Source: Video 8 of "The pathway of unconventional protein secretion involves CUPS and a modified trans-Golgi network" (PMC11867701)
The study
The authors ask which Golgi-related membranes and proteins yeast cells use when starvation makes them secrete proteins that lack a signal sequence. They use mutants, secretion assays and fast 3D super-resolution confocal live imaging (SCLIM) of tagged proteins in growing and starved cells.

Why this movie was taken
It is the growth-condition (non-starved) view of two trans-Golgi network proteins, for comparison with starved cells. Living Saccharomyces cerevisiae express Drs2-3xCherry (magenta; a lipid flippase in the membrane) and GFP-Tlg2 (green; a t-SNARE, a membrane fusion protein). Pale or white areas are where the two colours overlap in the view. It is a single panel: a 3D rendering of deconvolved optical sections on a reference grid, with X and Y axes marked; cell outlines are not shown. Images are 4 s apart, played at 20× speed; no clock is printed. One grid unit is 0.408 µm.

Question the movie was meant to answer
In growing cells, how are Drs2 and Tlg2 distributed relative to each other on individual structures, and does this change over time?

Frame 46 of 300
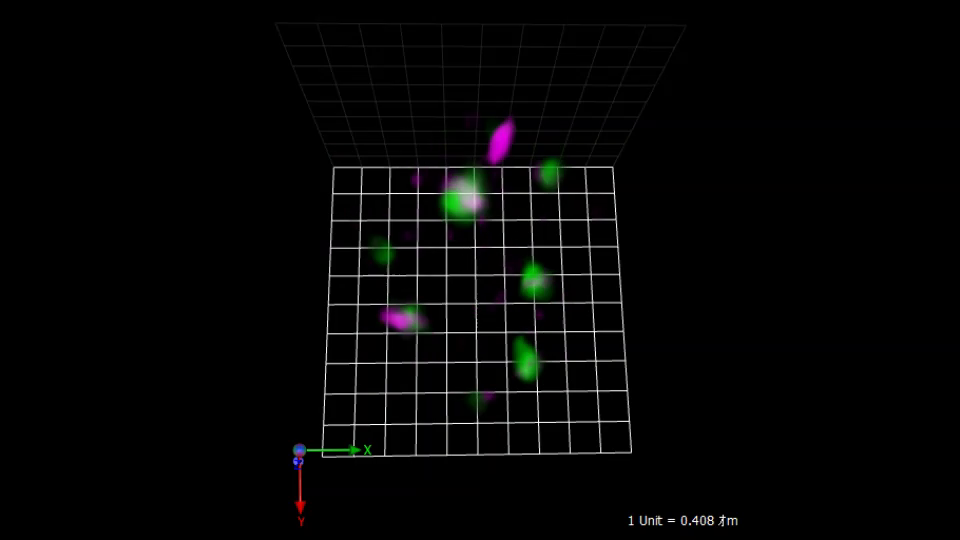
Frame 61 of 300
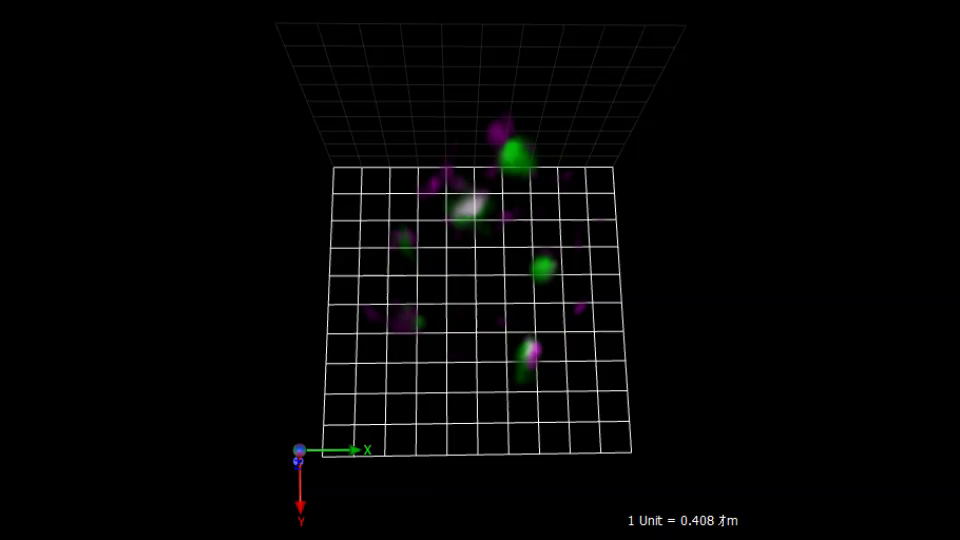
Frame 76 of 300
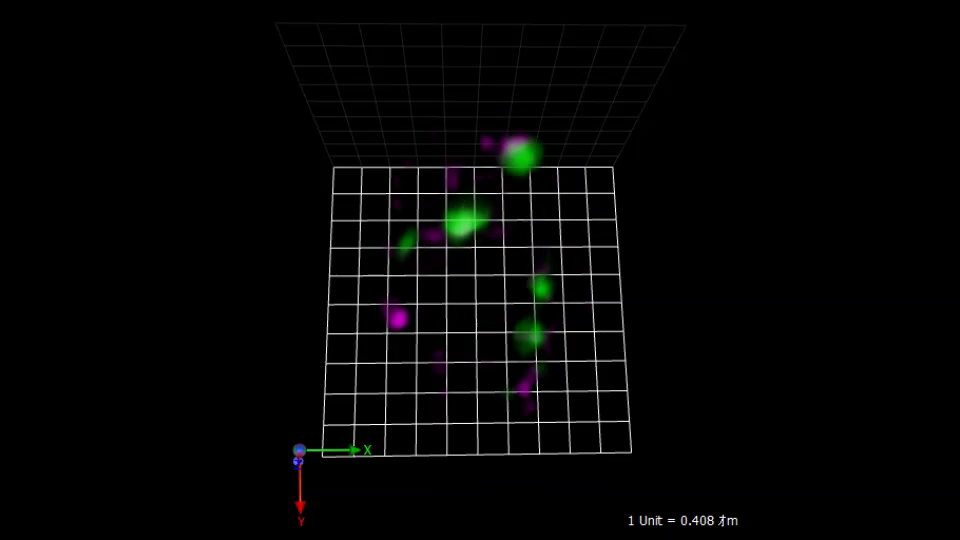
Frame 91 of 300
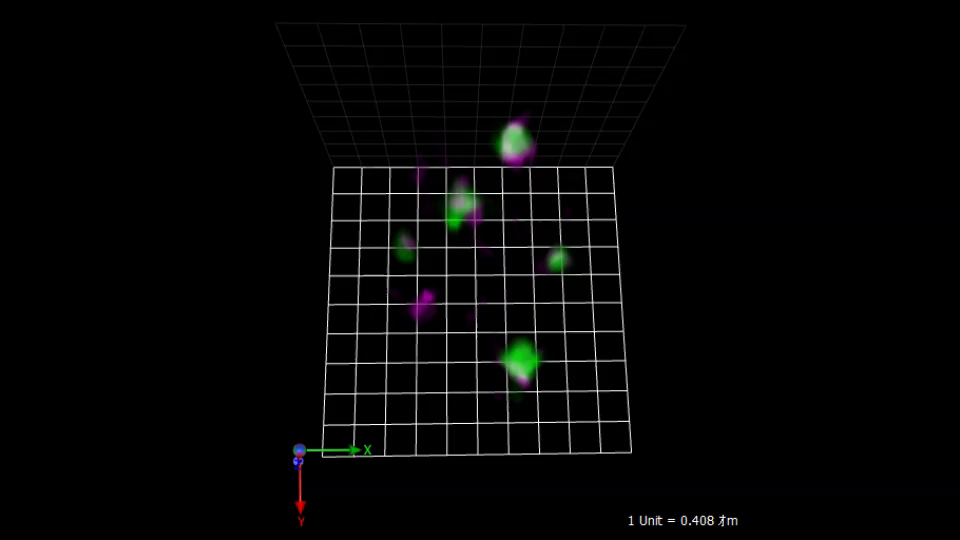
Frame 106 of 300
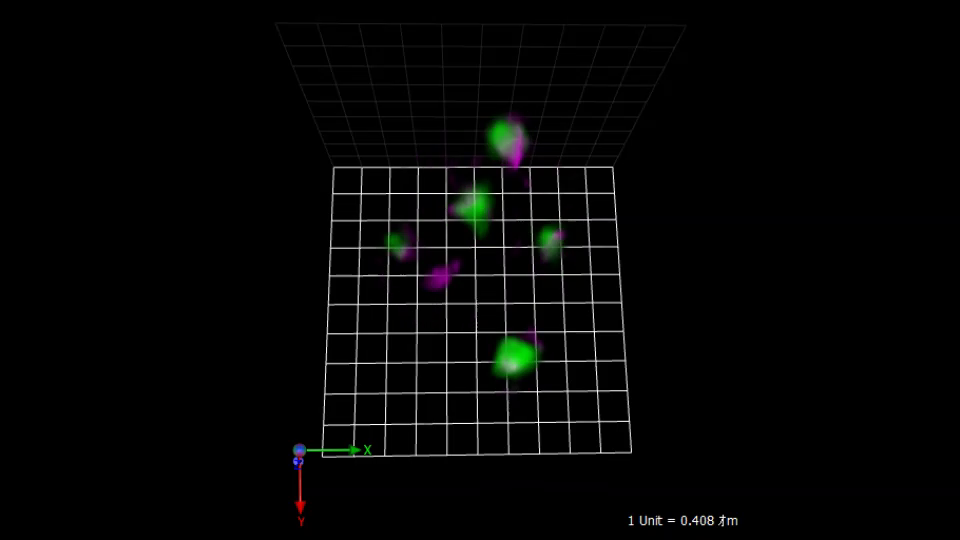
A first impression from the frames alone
An almost pure Drs2 body and an almost pure Tlg2 body converge into one mixed body, then re-zone. Seen: at 46 the end body is a nearly pure Drs2 rod and a separate Tlg2 body lies about 1.5-2 grid units away. At 61 that Tlg2 body is gone from its place and a bright Tlg2 body abuts the Drs2 body. At 76 Drs2 caps Tlg2, at 91 they overlap broadly with Drs2-only margins, and at 106 they are again a Tlg2 domain with a Drs2 flank. Established: maturation models have one cisterna exchanging its residents, and Tlg2 is a t-SNARE for fusion with returning vesicles. Inference: a mixed compartment may form here by capture or fusion of an older Drs2 membrane with a younger Tlg2 membrane, followed by re-sorting or separation. That would be assembly by encounter, distinct from flippase recruitment onto a single maturing cisterna.

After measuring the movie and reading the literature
Old Golgi body fades as new one fills
In one event in one growing yeast cell, a Golgi body showing only Drs2 lost about 70% of its signal before a neighbouring Tlg2 body overlapped it, which fits one compartment ageing out while another fills with Drs2 better than two compartments merging, although the movie cannot prove either.

Drs2 and Tlg2 mark successive states of the yeast trans-Golgi network. The first reader proposed that a Drs2-only body and a Tlg2-only body meet, become one mixed body and sort again. This rests on one event in one cell. Membrane continuity, depth and body identity cannot be tested in a single projected view sampled every 4 s.

The colours are as described. At volume 4 a Drs2-only rod lies 0.8-0.9 um from a small Tlg2 body. At volume 5 a brighter Tlg2 body abuts Drs2, volume 7 shows broad overlap and volume 8 a Drs2 flank.

The merger fits poorly. Drs2 in the end region fell from 144 to 40 before overlap, stayed at 37, then rose to 103. Drs2 elsewhere was nearly flat from volume 4 to 5, though edge clipping or a red-channel dip may contribute; the authors' own plots dip at 16-20 s. Most Drs2 in the mixed body cannot be traced to the rod.

A plainer history is that one compartment ended (both colours, then Drs2 alone, then fading) and a Tlg2 body nearby gained Drs2. The paper plots this order for two other bodies in the same cell. This is inference, and some measurements resist it: Tlg2 loss was abrupt rather than smooth, the small body carried Drs2 at volume 2, and local pairing of Tlg2 loss and gain (4 against 0.8 expected, P = 0.004) favours a moving body.

I then tested whether Drs2-poor Tlg2 bodies gain Drs2 more often beside a Drs2-only neighbour. In growth they gained in 3 of 9 steps with a neighbour and 9 of 21 without, so a neighbour is not required. Looser thresholds reversed this (9/13 against 7/17), and Video 10 leaned towards neighbours (3/4 against 1/4), so encounter is not excluded.

Re-zoning is not a special outcome: correlation in the same region swings between 0.75 and -0.64 afterwards. Of two starved movies, Video 10 shows a similar approach, with outside Drs2 falling 262 to 10 and inside rising 35 to 228; Video 9 shows contact for about 50 s without evident merging.

Zones that mix and segregate in one continuous cisterna are known, as are Tlg2 sub-compartments beside later TGN membrane. What remains new is only an unproven encounter candidate, best seen in Video 10.

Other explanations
1. Encounter with fusion or capture of a Drs2 membrane by a Tlg2 membrane (about 20%). For: abutment at volume 5; locally paired loss and gain (P = 0.004); 1 of 2 starved movies shows the form with inside Drs2 rising as outside Drs2 falls; gains beside Drs2 neighbours in Video 10 in 3/4 steps against 1/4. Against: in growth most Drs2 vanished before overlap, then total Drs2 rose 37 to 103; gains are no commoner beside Drs2 neighbours at the main setting (3/9 against 9/21). In Video 10 the Tlg2 body already held Drs2 (152 at volume 2, 35 at volume 3) and total Drs2 fell 297 to 179 by volume 6.

2. Projection or transient contact without continuity (about 20%). For: a single fixed perspective view, probable axial stretching (inference, orientation test inconclusive), and the Video 9 pair. Against: broad overlap recurs at volumes 10-11 (correlation 0.71-0.75).

3. Imaging dip or edge clipping (a contributor to any reading). For: the authors' plots also show Drs2 dips at 16 s and 20 s, and total Drs2 goes 758, 624, 579, 706 (volumes 4-7). Against: Drs2 outside the end region is nearly flat from volume 4 to 5, although it dips to 455 at volume 6. Clipping at the volume edge is not excluded.

4. Repeated frames: each volume is held 15 frames, which explains duplicates but not the changes.

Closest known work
Nearest is the source, PMC11867701 (opened): same movie and markers; Tlg2 then Drs2, and Tlg2 lost before Drs2, on single bodies. Encounters between bodies are not discussed in the passages read.

PMC6504898 (Kurokawa 2019, opened by search terms): dynamic mixing and segregation of zones in one maturing yeast cisterna, continuous by correlative EM; contacts and separations of cisternae remarked on as possible temporary continuity. Differs: other markers.

PMC10361720 (Toshima 2023, opened by search terms): Tlg2 in a sub-compartment adjacent to Sec7 membrane, some Tlg2 alone. Differs: Sec7, not Drs2.

PMC6703704 (Tojima 2019, opened by search terms): Tlg2 first, Sec7 arrives on the pre-existing Tlg2 compartment.

PMC5047698 (opened by search terms): later markers begin as small puncta on earlier cisternae and spread; zones segregate.

PMC10950332 (opened by search terms): ERGIC approach and contact with ER exit sites; Gea2 before Tlg2; no Drs2 result in the passages returned.

PMC8999060: abstract only.

What is left as new: only the possibility of Drs2-Tlg2 encounter, seen as a candidate in Video 10 and unproven.

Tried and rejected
Overlap in the whole end region: fluctuates 0.13-0.82, so the event is not an outlier. Static-minimum grid subtraction left grid fragments as blobs; replaced by grid masking. Rod orientation as proof of axial stretching: too scattered. Threshold 45 in Video 9 merged touching bodies, so no intensity bookkeeping is claimed there. Neighbour test: small, linked steps not independent, and threshold-dependent, so it does not exclude encounter. Searches for Golgi or TGN cisterna fusion in yeast gave no direct report.

